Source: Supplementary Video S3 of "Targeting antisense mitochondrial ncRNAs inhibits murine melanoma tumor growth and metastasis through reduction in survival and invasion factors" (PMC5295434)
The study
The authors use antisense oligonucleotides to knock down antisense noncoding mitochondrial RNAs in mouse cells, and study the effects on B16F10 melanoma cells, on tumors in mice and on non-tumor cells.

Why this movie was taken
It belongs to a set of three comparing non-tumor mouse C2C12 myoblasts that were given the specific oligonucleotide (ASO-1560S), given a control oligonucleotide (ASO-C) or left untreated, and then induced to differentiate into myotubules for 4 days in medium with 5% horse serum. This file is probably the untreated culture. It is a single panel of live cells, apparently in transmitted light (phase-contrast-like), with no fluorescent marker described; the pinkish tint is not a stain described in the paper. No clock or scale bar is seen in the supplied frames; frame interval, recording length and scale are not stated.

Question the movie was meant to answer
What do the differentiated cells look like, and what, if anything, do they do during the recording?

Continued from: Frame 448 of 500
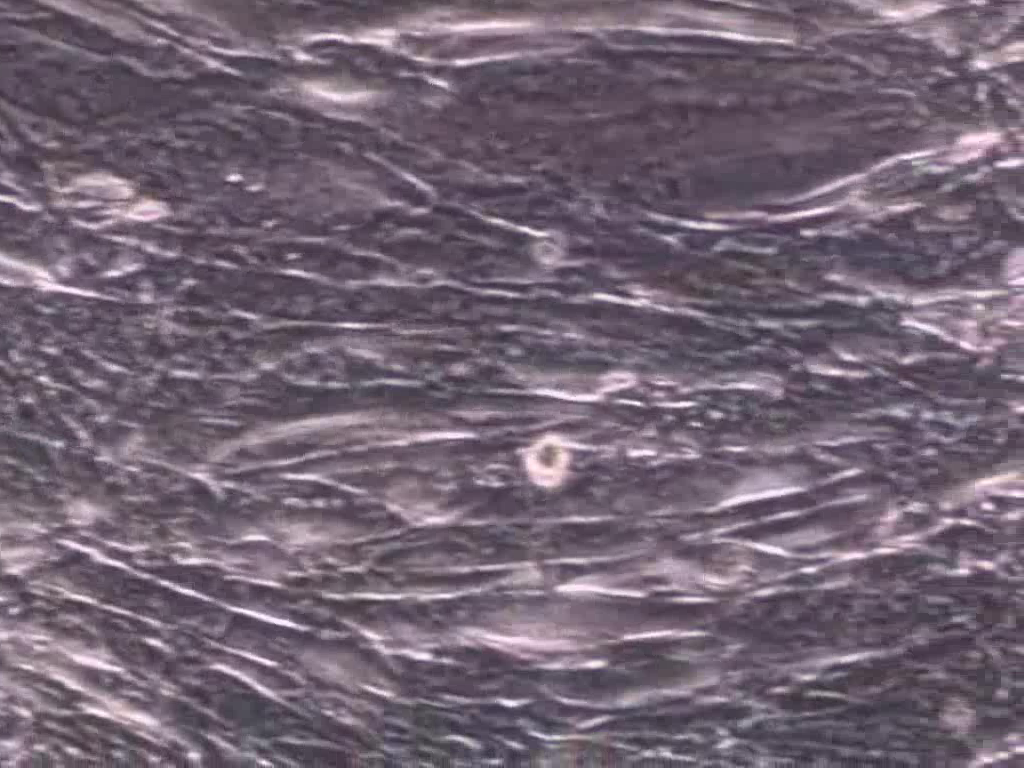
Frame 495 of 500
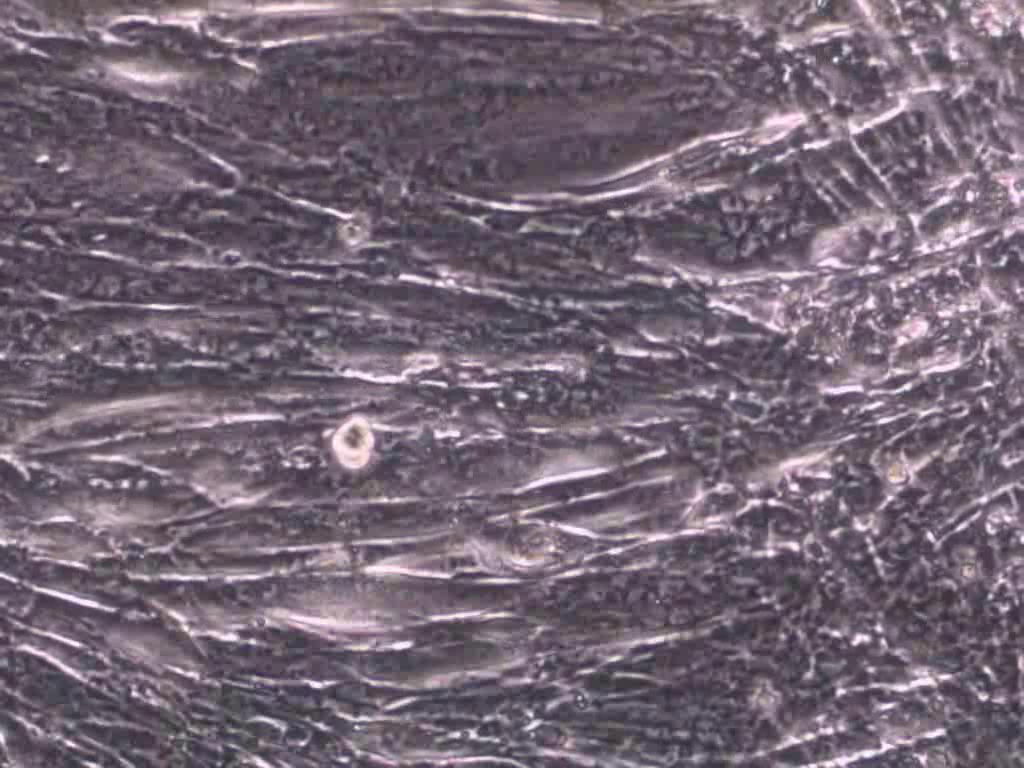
The myotube-rich sheet beats five more times, and four of these, peaking near frames 464, 473, 484 and 494, come while the view is still. A broad band beside the bright ring-shaped body shortens along its own axis by about 1% within two frames: its two ends move toward each other, then recover within three or four more. This is direct evidence of contraction in myotube-like bands, so calcium release is coupled to working actin and myosin there. The tissue beyond the band's far end moves the other way and is stretched. The two ring-shaped bodies and the wide dark territory hardly move, so force is shared unevenly. Frame 495 catches the last beat relaxing.

The parallel bands give way to a disordered, granular patch, probably mixing dying cells with poorly aligned ones. Nearby, closely spaced ridges cross the bands steeply. They could be perpendicular spindles or tension wrinkles in the sheet; their spacing, a large fraction of the ring-shaped body's width, is too coarse for sarcomeres. A cobbled cluster beneath the curved edge could be grouped myotube nuclei, but vesicles or debris would look similar, so fusion remains unproven.

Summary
C2C12 myoblasts in low serum are known to leave the cell cycle, align and fuse into myotubes, which build sarcomeres and contract when calcium is released from its store and pumped back. After 4 days this culture is a crowded sheet of elongated cells in local alignment domains, with broad, smooth bands that are probably myotubes.

The sheet beats from the first frames to the last, about fifty times, once every ten frames or so (mean 9.8). Each beat is a pull of one to three frames, a return over a few more, and a rest. In the first region (frames 1–120) a small rounded body moves by about a third of its width, and the movement weakens toward the large clump. As the view travels, other domains beat too: the oblique spindles (130–180), the tissue around a beaded chain and granular clump (190–261), the spindle fan (261–324) and a myotube-rich domain (325–495). Moving parts of one field start within a frame of each other but often go in opposite directions, so some stretches shorten while others are stretched. Between beats the tissue returns to its resting position. No fusion, detachment or progressive blebbing was seen. Real time is unknown.

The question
The differentiated cells are long, tapering and mostly parallel, with broad myotube-like bands among thinner spindles and scattered refractile, probably dying or loosely attached bodies. Multinucleation and striations are not resolved, so fusion is judged from shape.

What they do is contract, rhythmically and in every region visited. The best evidence comes when the view holds still: frames 1–69, 215–249, 354–391 and 460–500. In the last of these a myotube-like band shortens by about 1% per beat. Functional differentiation is therefore well supported, although calcium was not imaged. The paper's two other cultures, probably the oligonucleotide-treated ones, also beat about every nine to ten frames, so no loss of contraction is apparent in them. Single movies of different fields cannot compare strength, and which file is the untreated culture is only probable.

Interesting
1. Distant domains, and all three cultures, share nearly the same interval in frames. Electrical or mechanical coupling could synchronize one sheet, but not separate dishes. Under conventional conditions C2C12 myotubes rarely contract robustly on their own (PMC4650824), while 1 Hz electrical pulses make about 80% of them contract (PMC3534077), so external pacing is a real possibility; the background mentions none. Confidence is high for the rhythm and low for its source. Test with stimulation records, the true frame rate, and calcium imaging with and without pacing and gap-junction block.

2. Contraction is uneven: a band shortens by about 1% (460–500), while the gap between the beaded chain and granular clump is stretched by 2–3% (199–261). Refractile debris often lies at such alignment changes. Repeated stretching might promote cell loss there, or dead cells might create weak spots. Confidence is low for cause. Test with displacement maps plus caspase reporters, with and without blebbistatin.

3. Closely spaced ridges cross the bands steeply at frame 495, too coarse for sarcomeres. They could be tension wrinkles or a second layer of spindles. Confidence is low. Test with membrane and actin labels in confocal stacks, comparing contracted and resting phases.

